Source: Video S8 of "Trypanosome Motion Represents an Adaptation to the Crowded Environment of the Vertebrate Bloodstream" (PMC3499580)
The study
The authors use high-speed microscopy, micro-pillar arrays and computer simulation to examine how the blood parasite Trypanosoma brucei swims in different surroundings.

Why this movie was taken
To analyse one directionally swimming cell frame by frame. Wild-type bloodstream form T. b. brucei (strain 427), bright field, no fluorescent marker, acquired at 500 frames per second and shown in slow motion; the medium is not stated for this movie. Panel A: the movie appears above and below a graph, with rotation and beat numbers added by the authors. The graph plots velocity in the swimming direction (µm/s) against time (ms) for the nucleus (blue) and posterior tip (red); grey bands mark single beats. The lower copy carries blue and red position traces. Panel B: still images from the same movie, 0 to 364 ms, 28 ms apart, with a µm scale. Coloured lines, arrows and ovals are the authors' annotations. The free end of the flagellum is anterior. There is no running clock.

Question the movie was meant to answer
How do the flagellum and cell body move during swimming, and how does this relate to the cell's displacement over time?

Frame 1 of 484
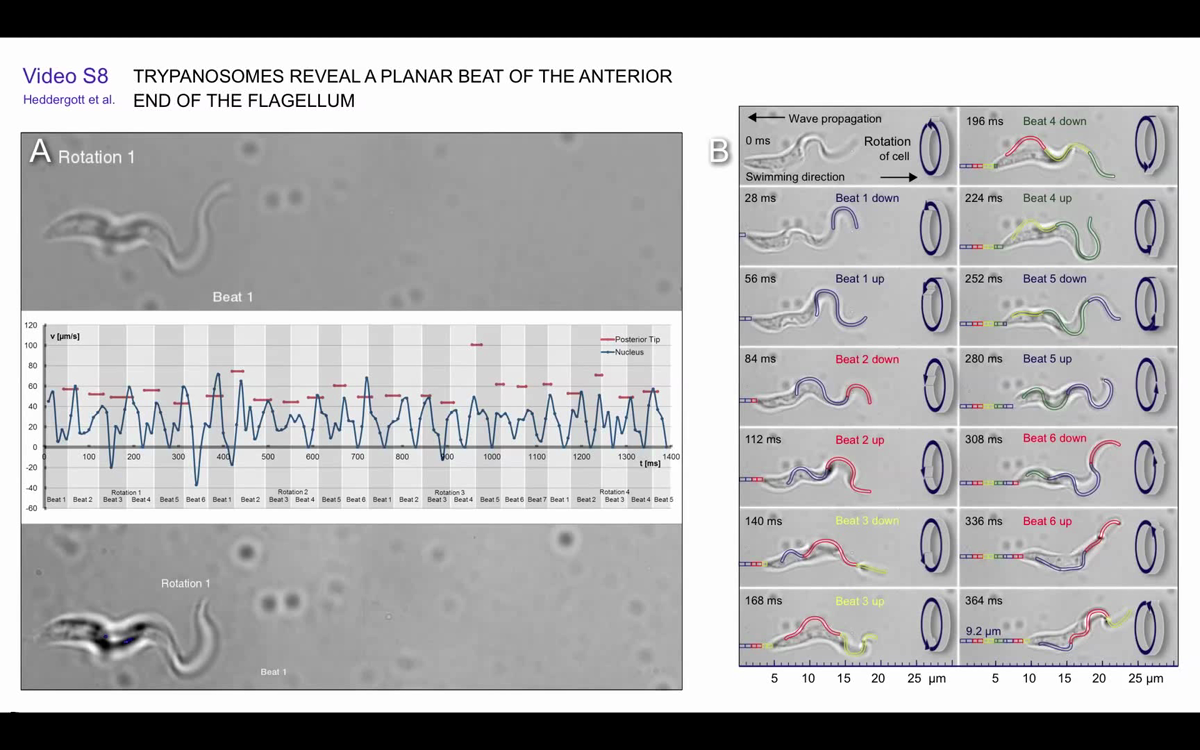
The cell is a bloodstream-form trypanosome, an elongated parasite driven by one flagellum that emerges near its posterior end, runs attached along the body and continues beyond it as a free anterior tip. From other work, dynein motors slide microtubule doublets in the 9+2 axoneme to bend the flagellum, with a paraflagellar rod alongside. Because the attachment zone ties the flagellum to the flexible microtubule corset under the membrane, each bend also deforms the body. Forward swimming uses waves that start at the tip and run toward the base, pushing fluid backward so the flagellum leads. At this scale viscosity dominates and the cell does not coast, so its velocity should follow the stroke almost instantly. The flagellum's winding course around the body, a half turn in T. brucei (PMC4752354), probably converts beating into rotation.

At the start of rotation 1, beat 1, the free flagellum is strongly curved ahead of the tapering anterior body, and the body itself is bent, consistent with waves already travelling along it. One frame cannot show their direction. The authors' completed trace predicts pulsed progress: nuclear velocity rises and falls, occasionally turning negative, with about six beats in the first rotation. The still series opens on a different shape and marks 9.2 µm gained in 364 ms over its own six beats. The movie tests how these strokes produce that advance.

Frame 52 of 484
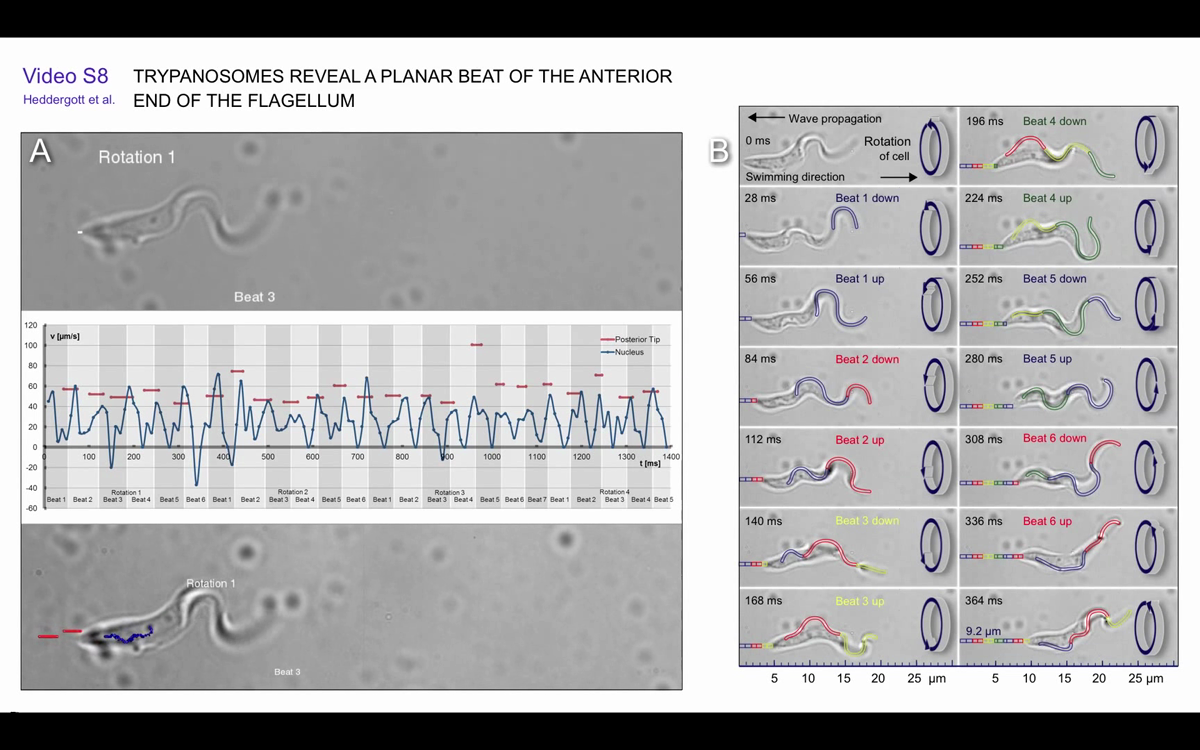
The flagellum is pulling the cell forward with tip-to-base waves, whose direction can now be seen. The bend at the front of the body in beat 1 slides back along the cell while the posterior end moves forward, and by beat 3 a fresh S-shaped wave occupies the anterior flagellum. The attached flagellum carries each bend into the body, so the nuclear trace wavers sideways as it advances. By the authors' graph, each beat takes roughly 60 ms, and nuclear velocity falls between thrusts, briefly below zero during beat 3, as expected without inertia.

During beat 2 the free flagellum looks nearly straight, then reopens into a deep curve. Dynein activity probably has not stopped: a roughly planar beat would look straight when the rotating cell turns that plane edge-on. A transient straight phase of the stroke is the alternative. Rotation 1 is still incomplete, so later turns should test whether this straight view recurs.

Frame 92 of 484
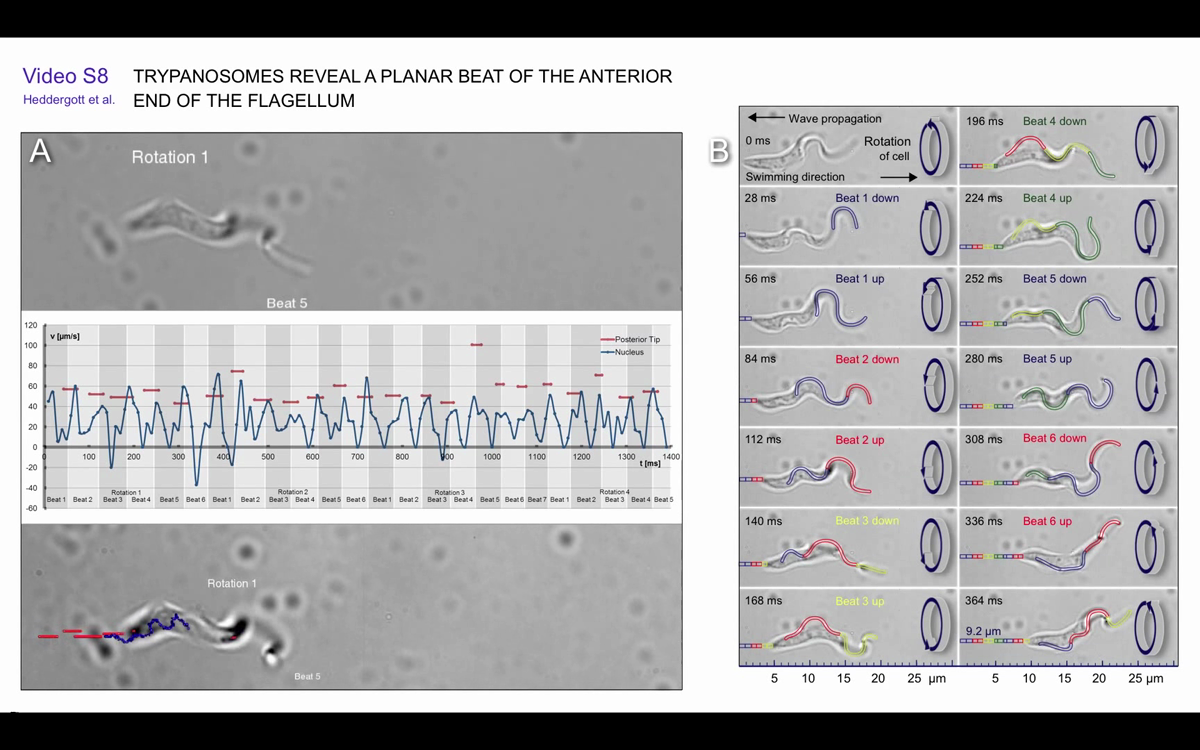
The trypanosome completes beat 4 and enters beat 5, each wave starting in the free flagellum and running back into the body. In beat 4 the anterior flagellum swings to one side and folds into a sharp bend, which then slides rearward until the attached body itself arches around it. The nucleus is carried sideways as these bends pass, so its track zigzags, whereas the posterior tip follows an almost straight line. The tip's separate trace segments suggest a short thrust per beat, consistent with thrust fading as the stroke changes in viscous fluid.

By beat 5 the front of the flagellum looks foreshortened, with dense, dark spots where it probably runs toward or away from the viewer. This comes about three beats after the straight view in beat 2, half of a six-beat rotation, as expected if a planar beat turns edge-on twice per turn. That favours body rotation, but a real out-of-plane bend would look similar.

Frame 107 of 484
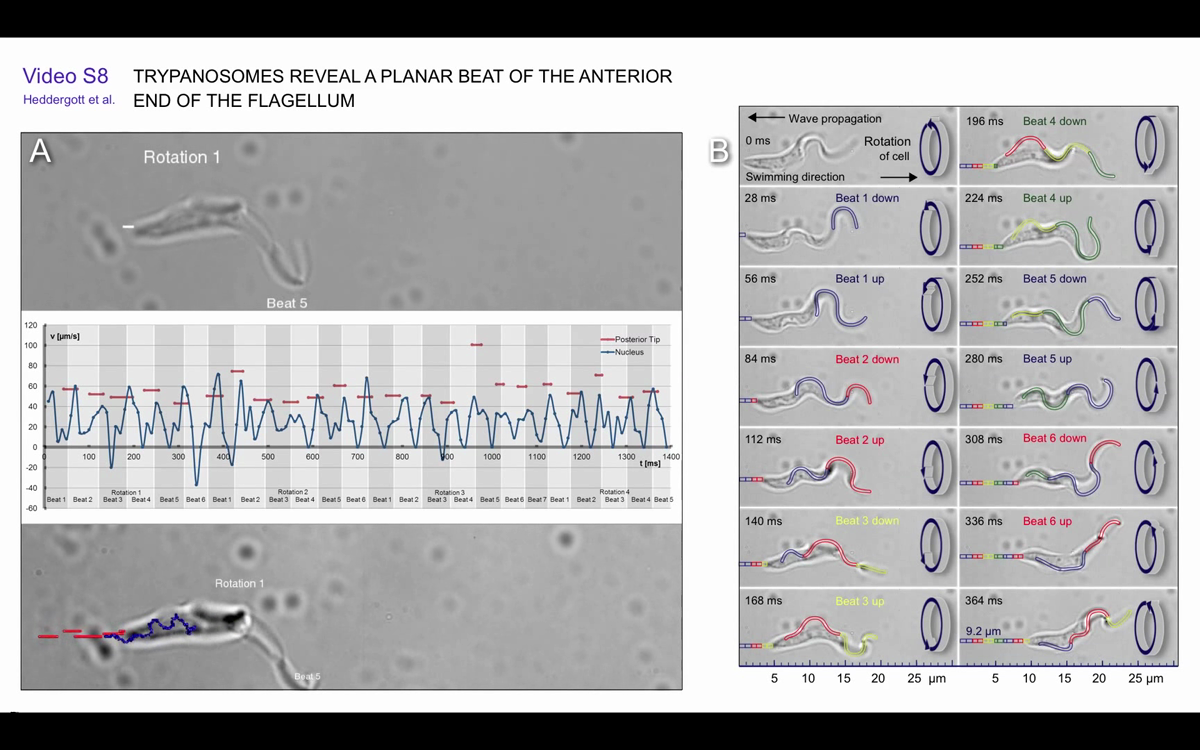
The trypanosome continues beat 5, sending its existing bends backward from the free flagellum into the body. The tight, dense bends at the front slide rearward relative to the advancing posterior end, and the attached flagellum pulls the body from a wavy outline into a smoother, shallow arch. The nuclear track lengthens only a little and partly sideways, so this phase adds little forward movement there, while the posterior tip begins another trace segment.

Ahead of the body, the free flagellum becomes nearly straight, then its tip folds into a narrow hook, probably the start of the next tip-to-base wave. This straight view comes about 190 ms, or three beats, after the one in beat 2, and it is close to its mirror image: the flagellum now angles off toward the opposite flank, and the thin raised edge of the body is on the other side too. A roughly planar beat carried round by half a turn would look just like this, whereas a pause in the stroke would not be expected to change sides. A straight phase of the stroke could still add to it.

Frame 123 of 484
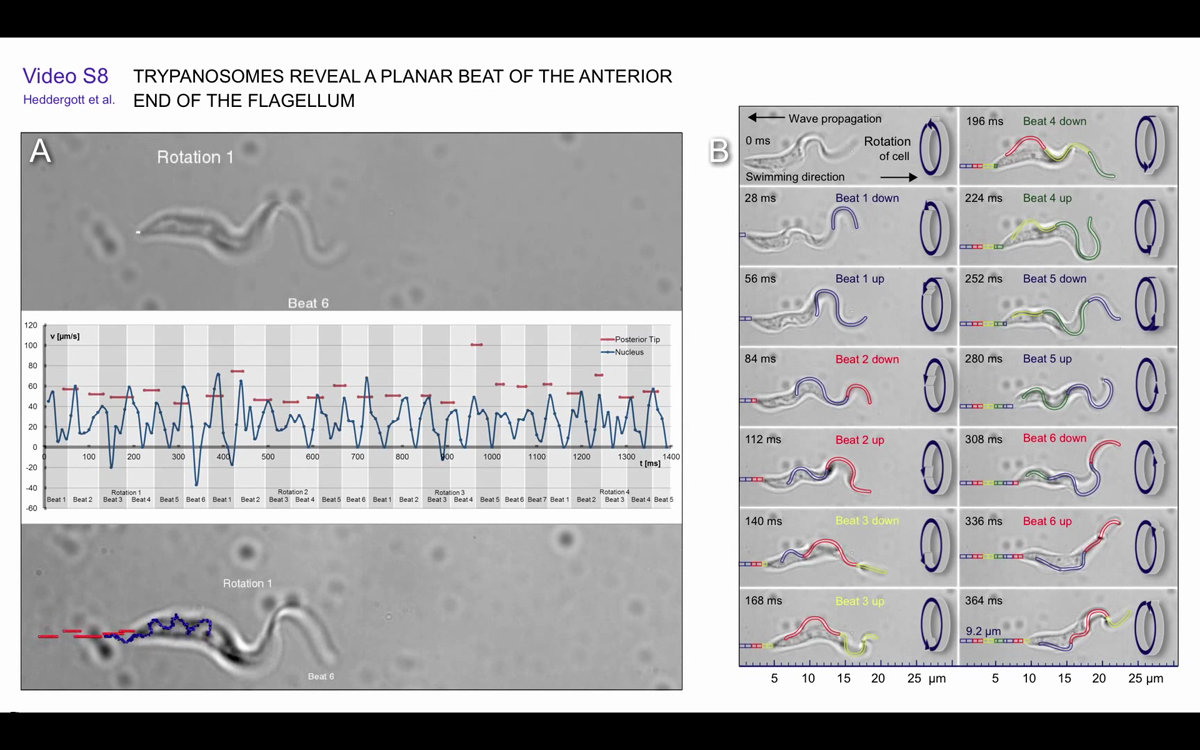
The trypanosome starts beat 6, and the hook that formed at the tip now grows into a full wave and runs toward the body. The hook opens into a U-shaped bend, the free end curls over ahead of it into an opposite bend, and the U moves back to the front of the body, leaving an S-shaped flagellum. Alternating bends like these probably reflect dynein activity switching between opposite sides of the axoneme.

As the bend reaches the attached flagellum, it draws the anterior body sideways. The nucleus first moves forward, then turns almost purely sideways with its advance stalled, fitting the velocity peak and sharp fall plotted around the start of beat 6. The wave is thus partly spent bending the body instead of carrying the nucleus forward.

The hook opens within the image plane only about 30 ms after the straight view, too soon for a quarter turn of the cell. A straight stretch between two bends therefore probably exaggerates the edge-on look, without explaining why it changed sides.

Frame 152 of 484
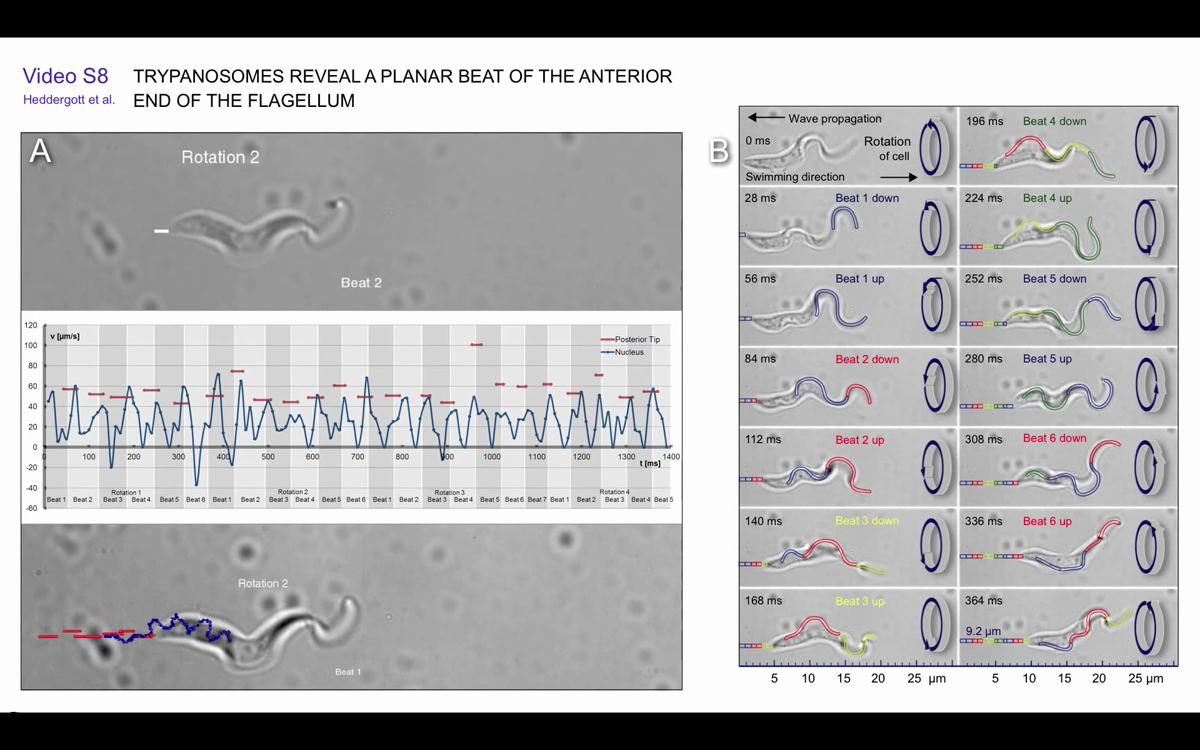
The trypanosome ends its first rotation and delivers beat 1 of the second, running another wave from the free tip into the body. The flagellum bends into a deep U just ahead of the body, its tip swings across and curls into the opposite bend, and the U slides back until the attached anterior body bows around it. By the start of beat 2 the tip has already hooked again, so new bends form before old ones leave the cell.

The nucleus first stalls and drifts sideways as beat 6 bends the body, where the authors plot its deepest dip, almost -40 µm/s. It then advances, and stalls again as the bow reaches it, fitting the plotted peak near 70 µm/s and the next dip below zero. Over the first turn the nuclear track gains about 8 µm in some 370 ms, so each beat nets only about 1.4 µm.

Beat 1 again lies broadly in the image plane, as in rotation 1. The dark spot at the tip may mean it now points toward or away from the viewer. If rotation explains the straight view, it should return around this beat 2.

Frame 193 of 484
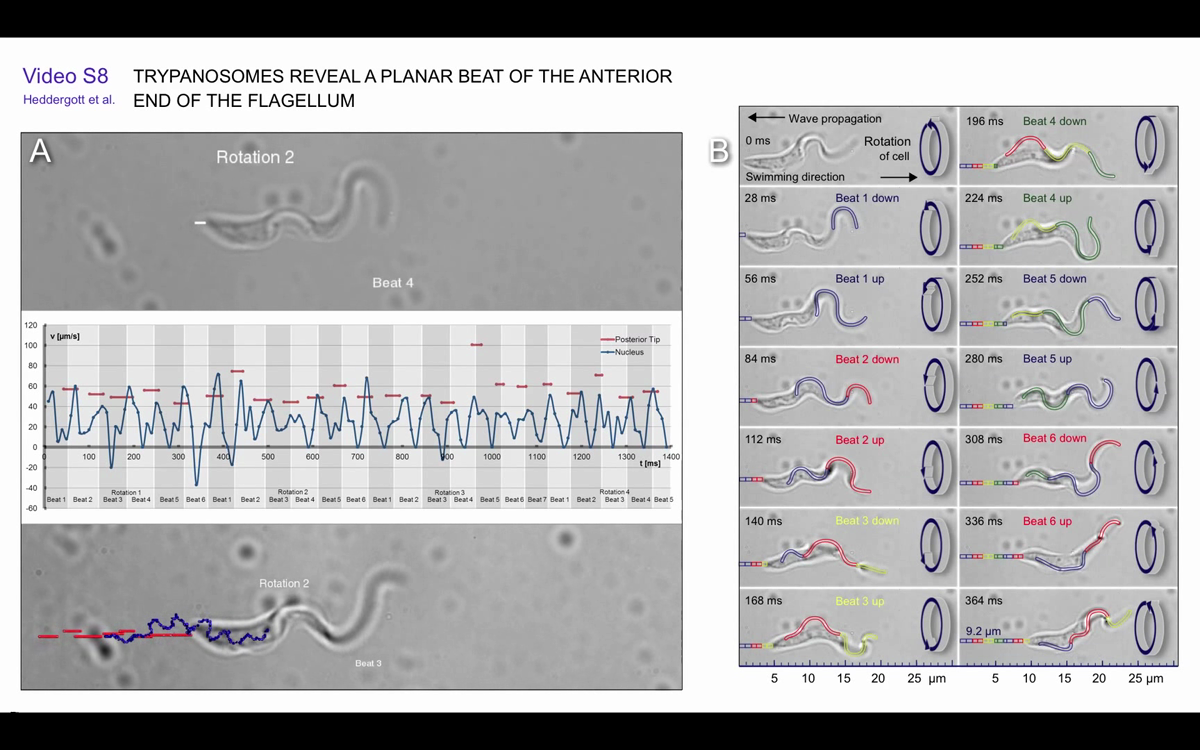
The trypanosome runs beats 2 and 3 of its second turn, and the straight view returns in beat 2 as rotation predicts. It repeats the beat 2 view of the first turn almost exactly, about 380 ms later: the flagellum angles toward the same flank, and the same thin scalloped edge, probably the attached flagellum in profile, stands out along the opposite one. A dense spot first marks the tip bend, then the base of the nearly straight free flagellum, so a bend lying partly along the line of sight probably keeps travelling rearward. That argues against dynein activity pausing. The body meanwhile relaxes into a shallow arch.

In beat 3 the tip hooks, opens into a U lying in the image plane, and the U slides back into the anterior body while the tip curls the opposite way. This change from straight to U takes well under one beat, too fast for a quarter turn at six beats per rotation. Rotation alone therefore cannot explain it; a straight stretch between bends probably contributes.

The nucleus keeps advancing with small sideways zigzags, and its plotted velocity falls between thrusts but stays positive through beats 2 and 3, suggesting that these successive waves overlap enough to avoid backsliding.

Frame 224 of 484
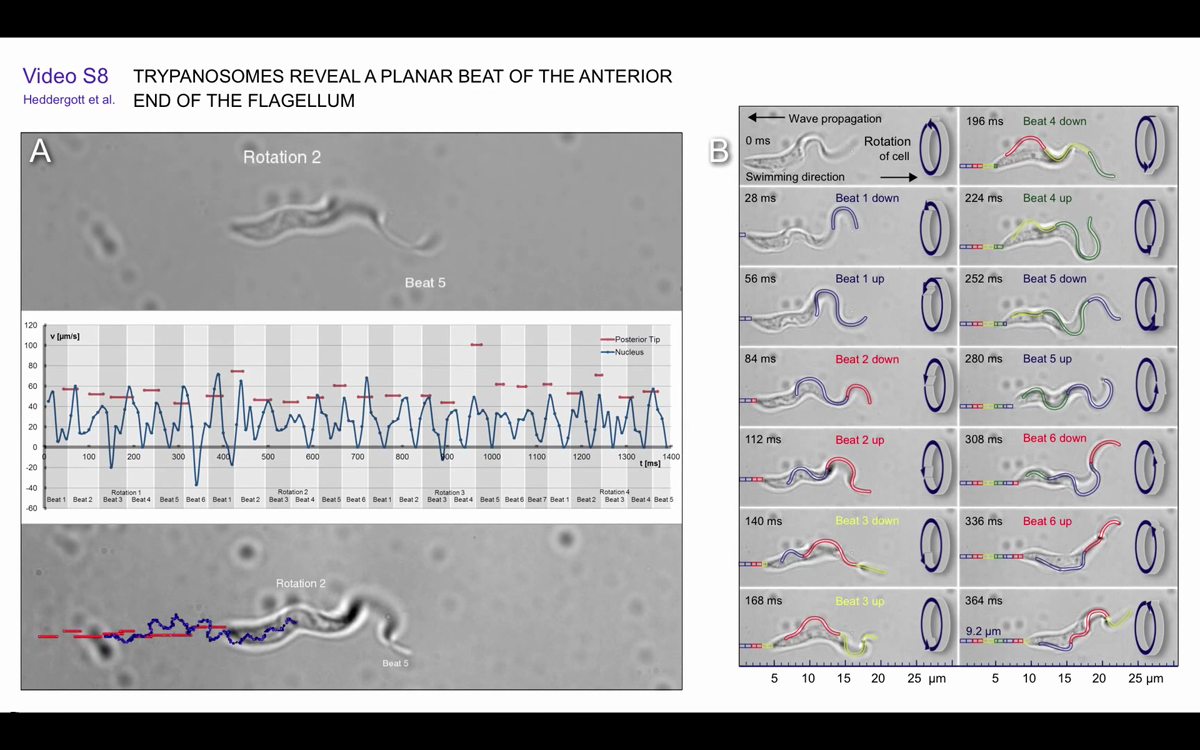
The trypanosome completes beat 4 of its second turn and begins beat 5. The tip swings over to form a deep U, broadly in the image plane, and a second, opposite bend opens ahead of it. The first U then slides rearward until the anterior body arches. A dense patch follows its rear flank to where the flagellum joins the body, so the flagellum probably leaves its beat plane there as it follows its winding attachment, turning a nearly flat wave into twist.

The nucleus creeps sideways while the body arches and advances more clearly as beat 5 begins. The plotted velocity falls to about zero at the end of beat 4, without backsliding.

By beat 5 the front bends look compressed and dark, with a kinked tip. The foreshortened view of rotation 1, beat 5 thus returns one turn later and three beats after the straight view, strengthening the case that the cell rotates a roughly planar beat, although an out-of-plane tip bend could contribute.

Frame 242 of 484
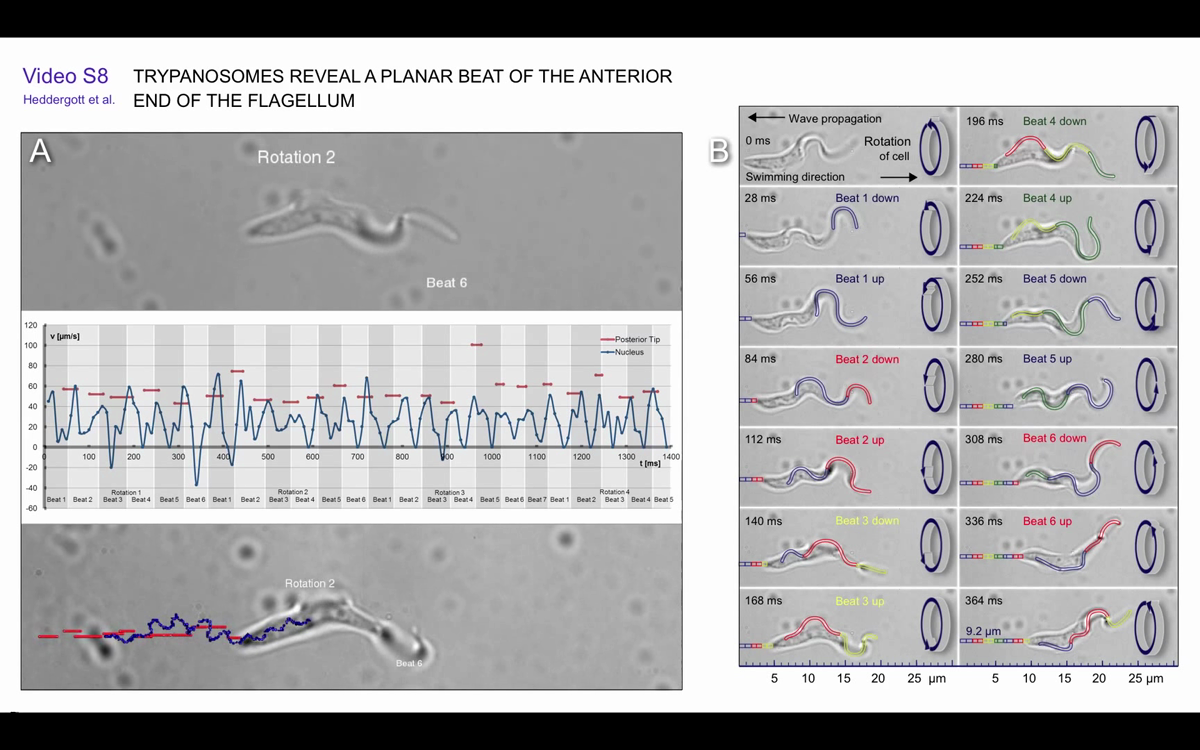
The trypanosome passes its last rotation 2, beat 5 bends into the body and starts beat 6. The U next to the body slides rearward and flattens into a broad arch of the attached anterior body, leaving the free flagellum almost straight. Its tip then folds into a dense, blurred hook, and that spot moves back toward the body while a new curved end appears ahead of it. The wave therefore keeps running through the straight view, probably as a bend lying partly along the line of sight, with dynein activity uninterrupted.

This straight view follows the one in beat 2 by about 190 ms, or three beats, as in rotation 1. Again the flagellum angles toward the flank opposite to that in beat 2, and the thin edge along the body has switched sides too. Such near mirror images half a turn apart are good evidence that the cell carries a roughly planar beat round with it. The leading upper copy already shows the next U opening in the image plane; a straight stretch between bends may therefore still contribute.

The nucleus creeps forward with little sideways motion and the posterior end advances, so rearward-moving bends still give net thrust.

